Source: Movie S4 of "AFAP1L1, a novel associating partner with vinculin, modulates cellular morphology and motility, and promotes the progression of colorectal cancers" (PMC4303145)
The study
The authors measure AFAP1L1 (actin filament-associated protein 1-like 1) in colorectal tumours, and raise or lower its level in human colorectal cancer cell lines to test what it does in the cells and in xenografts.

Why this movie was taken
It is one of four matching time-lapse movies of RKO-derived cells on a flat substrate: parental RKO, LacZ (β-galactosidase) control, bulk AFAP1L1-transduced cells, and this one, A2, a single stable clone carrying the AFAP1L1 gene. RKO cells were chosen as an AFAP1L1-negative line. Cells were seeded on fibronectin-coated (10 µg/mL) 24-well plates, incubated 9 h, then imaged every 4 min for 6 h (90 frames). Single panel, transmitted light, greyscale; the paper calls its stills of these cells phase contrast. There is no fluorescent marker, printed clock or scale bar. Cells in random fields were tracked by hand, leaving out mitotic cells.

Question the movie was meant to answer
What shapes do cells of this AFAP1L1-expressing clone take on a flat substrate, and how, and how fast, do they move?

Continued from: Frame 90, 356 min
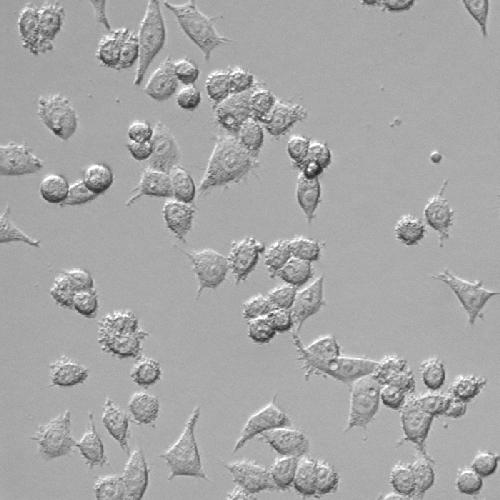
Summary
Cells of this AFAP1L1-expressing clone grip fibronectin, extend processes and contract, probably through integrin adhesion, actin protrusion and myosin tension. At 0 min spindles, compact spiky or blebbed cells and clusters coexist, and all persist at 356 min. Single cells switch between these forms within minutes. Extension usually takes several frames, whereas recoil after an end or contact is lost often takes one or two (160–164, 192–196, 332–336 min). Release is followed by compaction, respreading or repolarisation, so it does not dictate one outcome. Clusters repeatedly split and join (80, 104, 208–212, 316 min).

Mitosis is superimposed on this. Cells withdraw processes, become smooth spheres and divide after a variable time, from about 16 to 36 min; one cell cleaves almost an hour after it first rounded. Divisions recur from 32 to 356 min, and daughters respread through spiky forms. The large isolated spindle of 0 min shows the whole sequence, rounding by 60–64 min and dividing by 76 min.

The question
The movie answers this partly. The shapes are clear: two-ended spindles, teardrops, polygons and thin sheets beside compact, spiky cells (0, 96, 184, 260 and 356 min). Cells move by cycles of protrusion, re-anchoring and recoil, with unstable polarity and little persistence. The lone motile cell travelled a little over two compact-cell diameters in 48 min, then reversed repeatedly. By 192 min its centroid had covered roughly ten diameters of path, shape change included, yet it lay about one diameter from its start; it then attached to a neighbouring group and ended almost where it began. Strongly anchored spindles hardly moved. Without a scale bar I cannot give a speed in µm/h.

The matching movies give a rough comparison, from one field each. Spindles are not special to this clone: parental cells form flat groups with spindles, and LacZ cells include long spindles that stay put for hours. Small isolated objects here, mostly single cells and pairs, are rounder (median length-to-width ratio about 1.4–1.6, against 2.0–2.2 in the parental and 2.0–2.8 in the LacZ field) and shift further per frame (roughly 1.1–2.2 times parental and 1.6–2.5 times LacZ, depending on settings). Bulk AFAP1L1 cells resemble the clone. This fits AFAP1L1 favouring compact, restless cells over stable spindles, but density, cell pairs, shape change and clonal variation also affect these numbers, so cause is not shown.

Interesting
1. Some daughters lie along a retained process (76 and 200 min), so adhesion remnants may guide the division axis, as retraction fibres do in other adherent cells (PMC4910015, PMC7614879). Confidence is low, from two cases. Test: measure division angles against pre-mitotic shape, on micropatterns or after severing the remnant.

2. Slow extension and abrupt recoil suggest that tension exceeds adhesion. I am fairly confident of the pattern, though one tail grew within 4 min (236–240 min), but not of the mechanism; contact-triggered retraction also fits. Test: image paxillin and F-actin with traction force microscopy, faster than every 4 min, with myosin inhibition and AFAP1L1 knockdown.

3. Elongation is often uncoupled from travel: spindles can form while one end stays fixed (64 min), and anchored ones barely move. Since control spindles are also static, AFAP1L1 might raise motility by weakening stable two-ended anchorage. In gastric cancer cells, by contrast, AFAP1L1 overexpression made cells elongate (PMC9835296), so its effect on shape may depend on the cell type. The uncoupling is moderately certain; the AFAP1L1 link is a guess. Test: correlate aspect ratio with displacement cell by cell in many fields of all four lines, excluding mitotic rounding, and use inducible expression.

